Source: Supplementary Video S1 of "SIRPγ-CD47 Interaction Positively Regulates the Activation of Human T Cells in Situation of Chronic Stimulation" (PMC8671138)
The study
SIRPγ is a surface protein of human T cells, absent in rodents, that binds CD47, a protein found on nearly all cells. The authors re-examine what SIRPγ does in T cells, using antibodies, cell lines, blood T cells and humanized mice.

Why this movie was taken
It is part of the work on where SIRPγ sits on a T cell that meets an antigen-presenting cell. Jurkat cells (human T-cell line) carry a green cell tracker dye and were labelled live, before filming, with an anti-SIRPγ antibody (clone LSB2.20, red). Raji cells (human B-cell line, the presenting cells) are unstained, so appear only in grey; they were primed with the superantigen SEE (10 ng/ml, 30 min). Both were placed on a poly-L-lysine-coated slide and filmed by time-lapse microscopy once settled. Single panel. The caption does not say whether the Jurkat cells are wild-type or SIRPγ-high, and mentions no blocking antibody. Frame interval, duration and scale are not given.

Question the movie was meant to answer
How is SIRPγ distributed on the surface of Jurkat cells over time, in cells that touch a Raji cell and in cells that do not?

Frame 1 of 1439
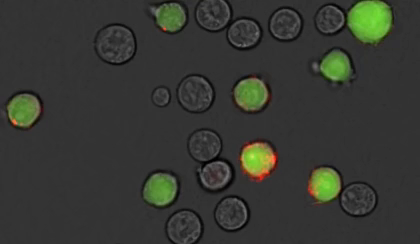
The Jurkat T cells meet Raji B cells here as in a minimal model of antigen presentation. The superantigen SEE links MHC class II on Raji to the T-cell receptors of Jurkat, which in other work triggers adhesion, actin and receptor reorganisation, and an immunological synapse. CD47, expected on both cell types, could hold SIRPγ at that interface. The movie asks whether SIRPγ gathers at the contact, stays out of it, or polarises without one.

SIRPγ is already unevenly distributed as filming begins. One free Jurkat cell carries abundant SIRPγ in coarse patches concentrated on one side, while other Jurkat cells show a thin, broken rim, a single cluster or almost none, so surface level, or labelling, varies widely. Two Jurkat cells already touch Raji cells. In one, SIRPγ lies mainly on the side away from the Raji cell, with a short process extending there; the other shows only sparse peripheral spots, with no obvious enrichment at the contact.

One frame cannot show whether contact caused this polarity. The unattached cell shows that clustering does not require a visible partner. The bivalent antibody may itself cross-link SIRPγ into patches, and LSB2.20 is reported elsewhere to block CD47 binding, which could weaken any retention at the contact.

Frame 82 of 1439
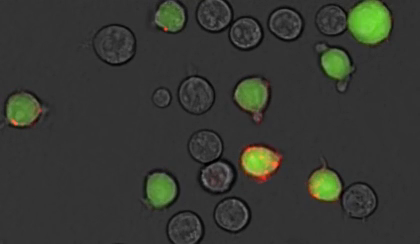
The free Jurkat cells are breaking their round symmetry and pushing out protrusions, and in several of them SIRPγ goes with the protruding surface. The middle cell, which had a thin, broken SIRPγ rim, now keeps it mainly on a new knob and at one upper edge. The SIRPγ-rich cell has drawn into a teardrop, with strong patches toward its tip and along its underside. A nearly SIRPγ-negative cell also protrudes at both ends, so visible SIRPγ is not needed for this shape change.

Cortical actomyosin probably drives both the shape change and the sweeping of antibody-bound SIRPγ toward one pole, as in capping; folded membrane in a knob could add to the signal. No cell has clearly migrated, so these protrusions cannot yet be called uropods.

Both Jurkat–Raji contacts persist without SIRPγ accumulation. In the lower pair, the Jurkat cell has lost its outer process and raised a thin, faintly labelled one elsewhere, while SIRPγ remains mostly on the side away from Raji.

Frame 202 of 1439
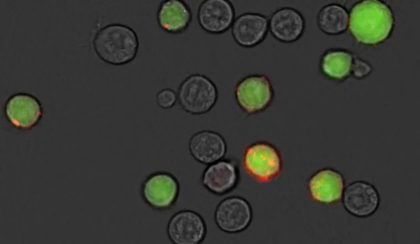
The free Jurkat cells have pulled in most of their protrusions and rounded up, so the earlier asymmetry was transient shape change rather than committed polarisation. The middle cell has lost its knob and again carries SIRPγ as small spots around the rim, which weakens my reading of this cell as progressive capping. Folded membrane in the knob probably explains part of its earlier signal.

SIRPγ is more stable in other cells. The SIRPγ-rich cell loses its teardrop tip but keeps a strong accumulation along its lower side plus coarse patches, and the leftmost cell keeps its main cluster. Such clusters outlast the protrusions, as expected if antibody cross-linking or cortical anchoring holds them. The nearly SIRPγ-negative cell swaps its two protrusions for one large lateral bleb, probably through local cortical weakening and pressure.

Both Raji contacts persist. In the lower pair, Jurkat loses its thin process while SIRPγ remains mainly away from Raji. In the upper pair, a small SIRPγ spot has appeared at the interface, about three times as bright as the rest of that cell's rim. The same contact showed no such spot earlier, which favours modest local recruitment, although two membranes seen edge-on could add to it.

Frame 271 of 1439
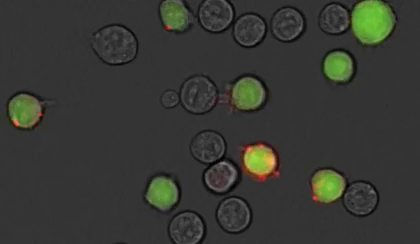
The middle Jurkat cell is now reaching for a Raji cell, and its SIRPγ goes with the reaching membrane. It first put out a broad, faintly labelled protrusion beside the Raji cell. That has given way to several thin processes, at least one apparently touching Raji, with SIRPγ on the processes and at their base while the opposite rim has lost its spots. SIRPγ was on the protrusion before any clear contact, so actin-driven extension probably carried it there; CD47 binding could hold it later. Folded membrane may exaggerate the enrichment.

The established lower pair shows the opposite arrangement: SIRPγ gathers into a compact cluster on the side away from Raji. The top Jurkat cell likewise bulges toward its Raji neighbour while its cluster stays on the far side.

Protrusions also form without contact. The SIRPγ-rich cell extends a labelled filament and largely withdraws it, whereas the leftmost cell's new process is unlabelled. The nearly negative cell has resorbed its bleb.

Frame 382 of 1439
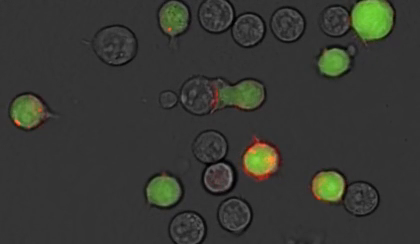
The middle Jurkat cell has turned its exploratory processes into a broad, flattened contact with Raji, and SIRPγ now forms a nearly continuous band along that interface. The band was already there while the connecting neck was narrow. The neck then widened and filled with dyed cytoplasm, drawing the cell into a dumbbell, while its rear rim stayed only faintly labelled. Actin-driven spreading after superantigen recognition would fit, though TCR signalling is not visible here. Labelled processes probably delivered the first SIRPγ, but the band has since gained more than half again in total signal while the signal over the cell body falls, so more SIRPγ seems to be arriving from the rest of the surface. CD47 not blocked by LSB2.20 could hold it. Stacked or edge-on membrane could also brighten the band.

A contact does not always produce this pattern. In the lower pair, the compact SIRPγ cluster has loosened into small patches, still away from Raji. The upper pair keeps only its small interface spot, about three times brighter than the rest of the rim.

The top Jurkat cell has withdrawn its bulge toward Raji and extended a thin process from the far side, near its SIRPγ cluster. The SIRPγ-rich cell, without contact, keeps SIRPγ around most of its rim.

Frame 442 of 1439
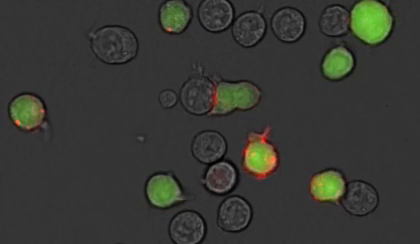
The middle Jurkat cell is consolidating its contact by moving its body up behind it and by bringing in more SIRPγ. The neck has widened and filled with dyed cytoplasm, so the dumbbell is becoming a stout, shallow-waisted cell, probably through cortical contraction and continued spreading against Raji. The SIRPγ band has gained about another half in total signal after the narrow neck has gone, which favours recruitment and retention there over a passing effect of protrusion, though edge-on membrane could still brighten it. The slightly pointed rear still carries a faint SIRPγ rim, so not all of the pool has moved to the contact.

The SIRPγ-rich cell shows that protrusions also concentrate SIRPγ without a partner. It pulls its filament back into a labelled cap, then extends a forked, web-based process from the same side, strongly labelled but touching no cell. A second nearly SIRPγ-negative Jurkat cell, lying near an unattached Raji cell, extends an almost unlabelled point.

In the lower pair, SIRPγ stays mainly away from Raji, with only a small spot near the contact's edge. The top Jurkat cell has withdrawn its process but kept its cluster.

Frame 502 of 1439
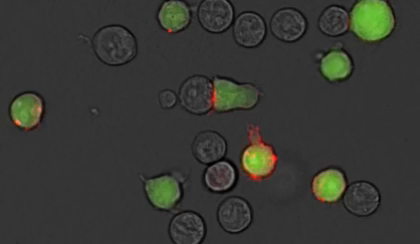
The middle Jurkat cell is holding its synapse-like contact while the rest of its body reshapes, and SIRPγ keeps gathering at the contact. The cell first smoothed its waist, then narrowed again at the rear into a thinly dyed knob with a tiny tail, leaving most of its dyed cytoplasm toward Raji. Rear cortical contraction would fit, though a uropod is unproven. The SIRPγ band strengthens through both shapes, by about a third in total, and is brightest along one part of the interface. It now holds nearly all of the SIRPγ that stands out on this cell, while the rear knob shows only a faint rim. This favours recruitment from the rest of the surface over a by-product of body shape, but does not identify CD47 as the anchor.

The SIRPγ-rich cell lengthens its forked process into a stalk with fine, labelled filaments, then partly retracts it. A dense lateral SIRPγ patch sharpens meanwhile, again without a partner.

In the lower pair, Jurkat rounds up and loses its spot near the contact's edge; SIRPγ remains mainly on the far side. The second nearly negative cell sprouts several almost unlabelled points, one toward the Raji cell beside it.

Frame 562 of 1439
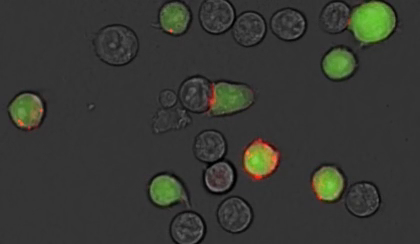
The middle Jurkat cell keeps its synapse-like contact as it relaxes its rear, and SIRPγ remains banded along the interface. The narrow knob has merged into a smooth cone filled with dyed cytoplasm, probably as rear cortical constriction eased, so the knob was not a stable uropod. The rear rim still carries only faint SIRPγ. The band's steep growth has slowed, and it has now outlasted several body shapes, strengthening the case for local retention, although CD47 binding remains untested here.

The SIRPγ-rich cell retracts its stalk, leaving a small labelled cap and patches around much of its rim. Without a partner, protrusion-linked SIRPγ returns to the cell body, probably as actin support collapses and membrane is pulled back.

The second nearly negative cell replaces its points with one tapering process directed at the neighbouring Raji cell. Only its base carries faint SIRPγ, so reaching needs very little; firm contact is uncertain. In the lower pair, SIRPγ still lies mainly away from Raji, while the upper pair keeps a small, distinct spot at the interface, about four times as bright as the rest of its rim.

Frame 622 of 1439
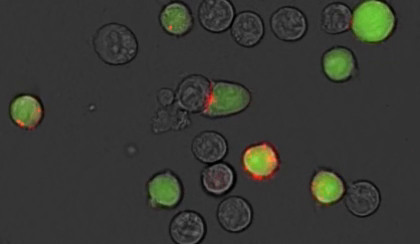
The middle Jurkat cell is settling into a stable, synapse-like contact. Its conical rear rounds into a smooth, blunt end, probably as cortical tension evens out. SIRPγ remains banded along the Raji interface, with its strongest patch now near the middle of the contact and little at the rear. Local clustering within a retained pool would explain this, though a slight tilt of the interface could also shift the brightness.

The lower pair makes a useful contrast. That Jurkat cell briefly tapers toward Raji and then rounds up, still close against it, but its interface gains no SIRPγ. Its far-side patches become fainter and more dispersed, so contact and reaching are not enough for recruitment. The upper pair lies between the two: its small interface spot is the strongest so far, four to five times the rest of the rim, yet far weaker than the middle band.

The second nearly negative cell withdraws its process without securing the neighbouring Raji cell, shows a few fine, faintly labelled filaments, then forms a small bleb on the flank away from Raji. The SIRPγ-rich cell briefly raises a fine filament while its rim patches persist.

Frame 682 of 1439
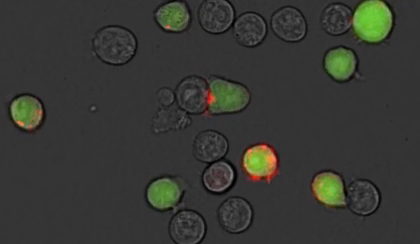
The middle Jurkat cell is concentrating SIRPγ within its contact with Raji. Its strongest patch has become a compact cluster near the middle of the interface, with thinner signal toward the edges. The band's total signal has stopped rising, so this is rearrangement of SIRPγ already at the contact rather than fresh arrival. The rear stays bluntly tapered and almost unlabelled, so rear reshaping is unlikely to drive it. Inward actin flow, which carries TCR clusters centrally in Jurkat synapses [PMC2912367], or antibody cross-linking could gather the retained pool; side-on folded membrane could mimic it.

The lower pair again fails to recruit SIRPγ. That Jurkat cell rounds up, then tapers against one edge of Raji, while faint SIRPγ stays on its far side.

The second nearly negative cell now reaches its Raji neighbour with a process that carries almost no label, appears to touch and persists, so an initial touch needs very little SIRPγ. The top Jurkat cell briefly extends an unlabelled process toward Raji and withdraws it, leaving its cluster on the cell body. Without a partner, the SIRPγ-rich cell bulges, retracts, and keeps short labelled filaments along its underside.

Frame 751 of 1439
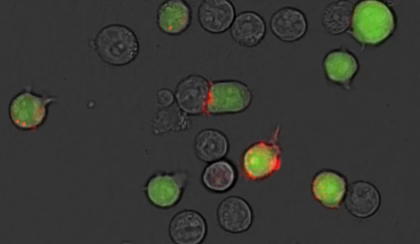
The middle Jurkat cell keeps its SIRPγ pool at the Raji contact but does not keep it tightly clustered. The compact central patch has spread into a more even band reaching both edges, with no loss of total signal, so the inward gathering I described last time was reversible, not progressive maturation. Local cortical flow or refolding of edge membrane could explain this. Its tapered rear meanwhile broadens into a blunt cylinder with only a faint SIRPγ rim, again separating retention from body shape.

The second nearly negative cell has lost its bridge to Raji and now protrudes elsewhere, so that touch was not a stable attachment. The lower pair's Jurkat cell rounds up, barely touching Raji, with SIRPγ still on its far side.

Without a partner, the SIRPγ-rich cell gathers a dense lateral cap, then extends a thin, weakly labelled process nearby while the cap stays on the body. The leftmost cell's new processes are unlabelled, away from its clusters. SIRPγ therefore does not simply follow every protrusion.

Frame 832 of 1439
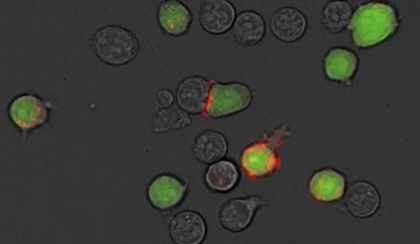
The middle Jurkat cell keeps SIRPγ at its Raji contact while the band goes on evening out. What remained of the mid-contact patch thins into a narrow band reaching both edges, as the cell tapers toward its rear, and the total signal holds. This continued loosening supports a retained but locally mobile pool, although a change in interface tilt could look similar. In the upper pair, Jurkat changes from round to angular and its interface spot weakens to barely above the rest of the rim. In the lower pair, the Jurkat rim facing Raji is for a while as bright as the far side, but as a diffuse rim, not a band, so the far-side bias is not fixed.

Without a partner, the SIRPγ-rich cell broadens its thin process into a branched, sheet-like extension, probably by actin-driven spreading. The extension is only weakly labelled, while dense SIRPγ stays on the cell body, so new membrane does not automatically draw in the clustered pool.

The second nearly negative cell tapers toward the Raji cell beside it, perhaps touching, then withdraws. One Raji cell grows a tapering protrusion without touching a Jurkat cell, so the presenting cells also reshape spontaneously.

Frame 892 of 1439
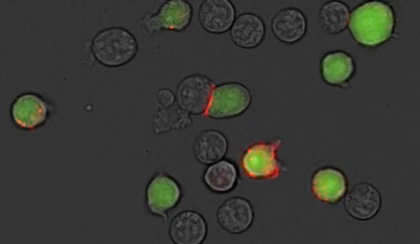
The SIRPγ-rich cell is pulling its branched extension back without having met a partner. The extension first thins to a narrow stalk, then shortens to a stub, leaving two labelled corners joined by an inward-curving edge. Cortical tension between points still stuck to the coated slide would give that shape. SIRPγ now lines the edge strongly, where the extension itself was only weakly labelled, probably because membrane folds and clustered protein is drawn together as the cell retracts.

The middle Jurkat cell rounds its tapered body into an oval, yet its SIRPγ stays in a narrow, fairly even band across the Raji contact, so retention again outlasts a shape change. The upper pair's interface spot recovers from its recent weakening and lengthens into a short line, as that Jurkat cell rounds; renewed enrichment or a better edge-on view could explain this. The lower pair still keeps SIRPγ mainly away from Raji.

The top Jurkat cell pushes out a broad, unlabelled protrusion while its cluster stays on the body. It also shows faint SIRPγ speckles over the body on the side nearer its Raji neighbour, on the upper or lower surface or taken inside. The second nearly negative cell protrudes at both ends, one tip pointing at Raji without clear attachment.

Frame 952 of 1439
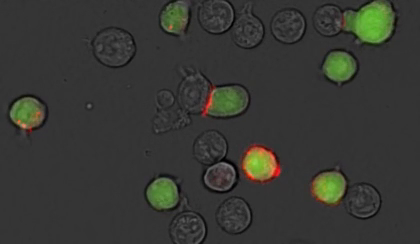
The upper Jurkat cell is pushing or being drawn into a short, dye-filled neck, and its SIRPγ stays at the tip against Raji. Its body and Raji have moved apart without the contact breaking, so adhesion there bears some tension. The SIRPγ line survives this change of shape, which supports modest local enrichment rather than an edge-on view alone, though it remains far weaker than the middle pair's band. That band persists, densest in its lower half, as the middle Jurkat becomes more cylindrical.

The SIRPγ-rich cell finishes retracting early in the interval. Its two corners collapse into a round body with one compact, strongly labelled knob and a nearly continuous rim, probably because cortical contraction gathers folded membrane and clustered protein there. No partner is involved.

The lower pair keeps SIRPγ away from Raji. The second nearly negative cell rounds up; a thin, almost unlabelled process of uncertain origin spans the gap to Raji. Several Raji cells also protrude, including the middle partner.

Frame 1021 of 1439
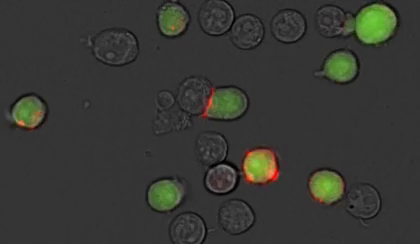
The middle Jurkat cell holds its synapse-like contact with little change, and SIRPγ still spans the interface as a band. A small labelled projection shows at the band's lower edge and then thins, while the Raji partner loses its tuft of protrusions. The band therefore does not depend on that Raji ruffling, and local folding at the contact edge could account for the projection.

The upper Jurkat cell keeps its neck against Raji while its body rounds up. The neck grows fainter and the SIRPγ line at its tip weakens late in the interval, so the modest enrichment I favoured there is less stable than the middle band; dispersal or a tilt of the small contact could explain this.

The SIRPγ-rich cell becomes squarish, raises and resorbs a small, weakly labelled bleb, and keeps its dense SIRPγ knob at a free corner, probably held by cortical anchoring or antibody cross-linking. On its other side a thin strand now spans to the adjacent undyed cell, without drawing SIRPγ there. The second nearly negative cell loses the process linking it to Raji, which was faintly labelled at its base, and then forms a pale bleb. In the lower pair a narrow gap opens and no SIRPγ band forms; that Raji cell has acquired dark granules, perhaps vacuoles or lipid droplets.

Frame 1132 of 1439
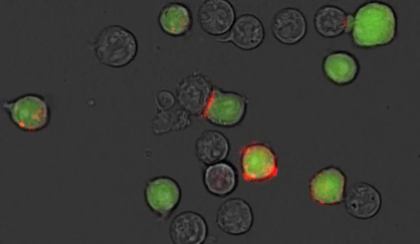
The middle Jurkat cell keeps its SIRPγ band against Raji while the rest of its body swings and broadens. The cylinder tilts, then becomes a wide, blunt-ended body with a shoulder beside the contact, probably as cortical tension redistributes behind a fixed adhesion. The rear still lacks comparable SIRPγ, so retention at the contact remains separable from body shape.

The SIRPγ-rich cell again gathers SIRPγ without a stable partner. It extends a short, labelled web toward the adjacent undyed cell, then withdraws it into a second dense corner, while its older knob persists. As in its earlier retraction, collapsing membrane probably concentrates clustered protein.

The upper Jurkat cell moves back toward Raji, shortening its neck until little dye shows there, and SIRPγ at the tip sharpens into a bright line. The cell then turns squarish and the neck begins to refill. The late weakening I noted was therefore not lasting loss. The lower Jurkat cell reaches a pale tuft across the gap, then presents a flattened edge close to Raji, yet forms no band. The second nearly negative cell resorbs its bleb and points an unlabelled process toward the Raji side; attachment is unclear.

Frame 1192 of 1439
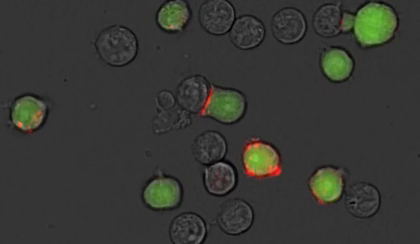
The middle Jurkat cell is remodelling behind an adhesion that holds, and SIRPγ stays at the Raji contact. The shouldered body draws into a smooth flask, narrower behind the contact and flared against Raji, probably through cortical contraction behind a spread actin-rich edge. SIRPγ now forms a thin band running to both flared edges, with no comparable signal at the rear, again supporting retention of a locally mobile pool.

The upper Jurkat cell rounds up while its neck widens and fills with dyed cytoplasm. The SIRPγ line at the tip stays visible but is somewhat weaker than when the neck was short, so filling the neck does not bring more SIRPγ to this small contact. SIRPγ on the opposite side of that cell meanwhile becomes more noticeable.

Without a stable partner, the SIRPγ-rich cell raises short, labelled projections and collapses them into an upper cap. Its newer lower corner softens into rim patches while the older knob persists, so some accumulations are more stable than others. The second nearly negative cell abandons Raji, briefly tapers the opposite way and rounds up. The lower Jurkat cell extends a pale tuft beside Raji, but SIRPγ stays mainly on its far side.

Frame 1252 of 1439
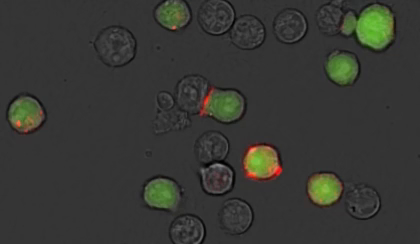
The lower Jurkat cell redistributes SIRPγ without recruiting it to Raji, and by the end it has pulled clear, leaving a visible gap. It first tapers away from Raji, with SIRPγ spots near the tip, then rounds up with fine spots around most of its rim. Its far-side bias therefore depended partly on shape and does not show stable exclusion from the contact; relaxing cortex and unfolding membrane probably dispersed the spots.

The middle Jurkat cell stays flask-shaped and keeps its SIRPγ band, thickest midway along the Raji contact.

The upper Jurkat cell swells its neck into a rounded bulb, the fullest of dye so far, nearly pinched from the body but still against Raji. Local cortical contraction behind it would fit. SIRPγ at its tip fades to a faint edge, making this enrichment less secure than the middle band, while a SIRPγ crescent brightens on the pole away from Raji. T cells are known to carry some surface proteins to such a distal pole [PMC3938182], but cell rotation could also bring the crescent into view.

Without a partner, the SIRPγ-rich cell raises a labelled, forked projection and withdraws it, leaving an upper patch while its older knob persists. The top Jurkat cell makes and loses a process but keeps its cluster on the body.

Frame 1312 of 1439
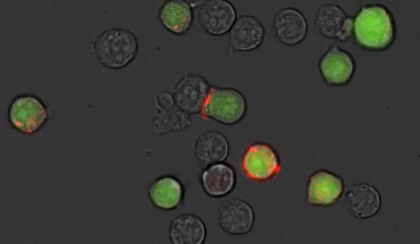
The upper Jurkat cell is draining the dyed bulb that joins it to Raji. The bulb loses most of its dye and narrows, with a small pale bleb beside it, while the cell body stays full and round and the two cells remain bridged. Cytoplasm probably drained back as the cortex squeezed the neck. Only faint SIRPγ is left at the tip, so enrichment at this contact remains insecure; a weaker crescent persists on the far pole.

The middle Jurkat cell barely changes, and its SIRPγ band persists with a small labelled hook at one edge. Its Raji partner raises fine filaments and withdraws them meanwhile, so the band again does not depend on Raji ruffling.

The lower Jurkat cell, still apart from Raji, extends a pale tuft away from it, then turns angular; its sparse SIRPγ has lost its far-side bias and forms no band. The top Jurkat cell appears to bridge to Raji by a thin, unlabelled process while its cluster stays on the body. Without a partner, the SIRPγ-rich cell rounds, softening its corner patches but keeping its older knob.

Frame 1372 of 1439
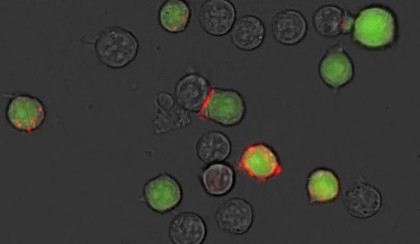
The upper Jurkat cell empties and then refills the bulb that joins it to Raji. The bulb first shrinks further, to a pale stub, then dye returns while the cell body stays round, so the neck has remained open to the cell. Cortical squeezing probably eased and let cytoplasm flow back. A short SIRPγ line brightens again at its tip as the bulb fills, consistent with modest enrichment that comes and goes, or is seen better as the bulb swells.

The middle Jurkat cell barely changes and keeps its SIRPγ band across the whole contact. The lower Jurkat cell rounds up with a small point facing away from Raji, and the gap between them widens, so this SIRPγ-poor contact was weak.

Without a stable partner, the SIRPγ-rich cell puts a faint filament toward the adjacent undyed cell, then draws into a lemon shape with a labelled corner there, opposite its persistent knob. The top Jurkat cell loses its bridge to Raji, and the second nearly negative cell tapers toward Raji and withdraws.

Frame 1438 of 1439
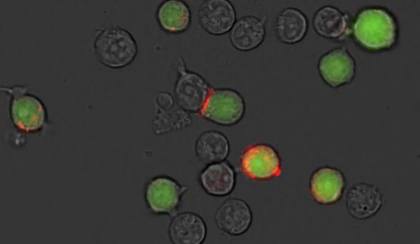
The middle Jurkat cell ends the movie with SIRPγ still banded along its Raji contact and little at its rear. Its Raji partner pulls into a pear shape with a thin process pointing away from Jurkat, yet the band holds, so retention also survives reshaping of the presenting cell. CD47 binding is a plausible anchor, but it is not tested here.

The upper pair reshapes on both sides. Its Raji cell contracts to about nine tenths of its width and then relaxes, while pale blebs flank the contact. The Jurkat bulb shrinks again to a small dyed knob, and its SIRPγ line turns into a weaker, blurred patch at the Raji edge. The lower Jurkat cell rounds and moves slightly nearer Raji, still across a gap, with sparse SIRPγ somewhat stronger on the far side.

Without a stable partner, the SIRPγ-rich cell loses its newer corner, leaving patches on that side, while the older knob persists. The leftmost cell tapers into an unlabelled process, its clusters staying mostly at the opposite end.

Contact can therefore accompany lasting SIRPγ accumulation, but only one pair shows it strongly, and clustering also occurs without contact. The closing stillness is a held image, not cells settling.

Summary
Jurkat T cells probe their surroundings with protrusions, and superantigen-primed Raji cells can hold those that attach. SIRPγ is patchy from the start (frame 1) and differs widely between cells. Early protrusions form and collapse without contact (frames 82–202). By frame 271 the middle Jurkat cell extends SIRPγ-bearing processes to Raji; by 382 they have become a broad contact with a SIRPγ band. Its body then moves up behind the contact (442–622), by about two thirds of a cell diameter. The band grows about fourfold between frames 301 and 622 and then levels off. Meanwhile SIRPγ signal over the cell body falls toward that of the nearly negative cells, and the whole-cell total rises by only about a third, so most of the band is relocated surface SIRPγ. The band tightens (682), spreads (751–832) and persists to frame 1438 despite reshaping of both cells, suggesting a retained but locally mobile pool. CD47 is a plausible anchor, and actin probably drives the reshaping; neither is shown directly. The upper pair gains a weaker, variable interface spot; the lower pair forms no band, opens a narrow gap by 1021 and is clearly apart from 1252. The SIRPγ-rich cell repeatedly redistributes SIRPγ without a stable partner. Elapsed time is unknown: the file holds 48 distinct images, each shown for about 30 frames, so speeds cannot be read.

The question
The movie answers partly. SIRPγ can concentrate and persist at a Raji contact: the middle pair shows this strongly from frame 382 to 1438, with little at the rear. The upper pair shows a small spot from about frame 121 onward, three to five times the rest of its rim and strongest before 682. It nearly fades at 832, returns at 892, and then fluctuates at the tip of a neck while a crescent appears on the opposite pole (1252). The lower pair touches from frame 1 without a band, so contact alone is insufficient. In cells without a stable partner, SIRPγ forms patches, clusters or caps that may move with protrusions (442) or stay on the body (751, 832), so clustering does not require contact. One strong pair cannot establish frequency, CD47 dependence or the effect of antibody cross-linking. Side-on membrane may brighten the band but does not explain the loss of signal elsewhere on that cell.

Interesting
First, SIRPγ lay on the middle cell's processes before clear contact (frame 271), but most of the band arrived afterwards (382–622). Protrusions may deliver the first SIRPγ, with contact then drawing in or trapping the rest. I am confident of the order, less of the mechanism. A general membrane dye would correct for folds; CD47-deficient Raji, actin inhibition and monovalent, non-blocking labelling would separate delivery from retention.

Second, the upper Jurkat cell's neck swells, empties and refills more than once while bridged to Raji: it forms by 952, is nearly gone around 1081–1110, is fullest at 1252, is almost empty around 1321–1350, refills by 1372 and shrinks again (1438). Cortical contraction may pump cytoplasm through a tethered contact, although the first emptying came as the body moved back toward Raji. The dye changes are clear; the cause is a guess. Imaging myosin and actin in three dimensions, with and without myosin inhibition, would test it.

Third, one undyed cell near the SIRPγ-rich cell carries faint anti-SIRPγ signal from frame 1 onward, at a roughly constant level, while the other undyed cells measured carry none in their interiors. It could be membrane taken from Jurkat before filming, an undyed Jurkat, non-specific antibody uptake or autofluorescence; I cannot choose. A B-cell marker, isotype control and tagged SIRPγ would distinguish these.

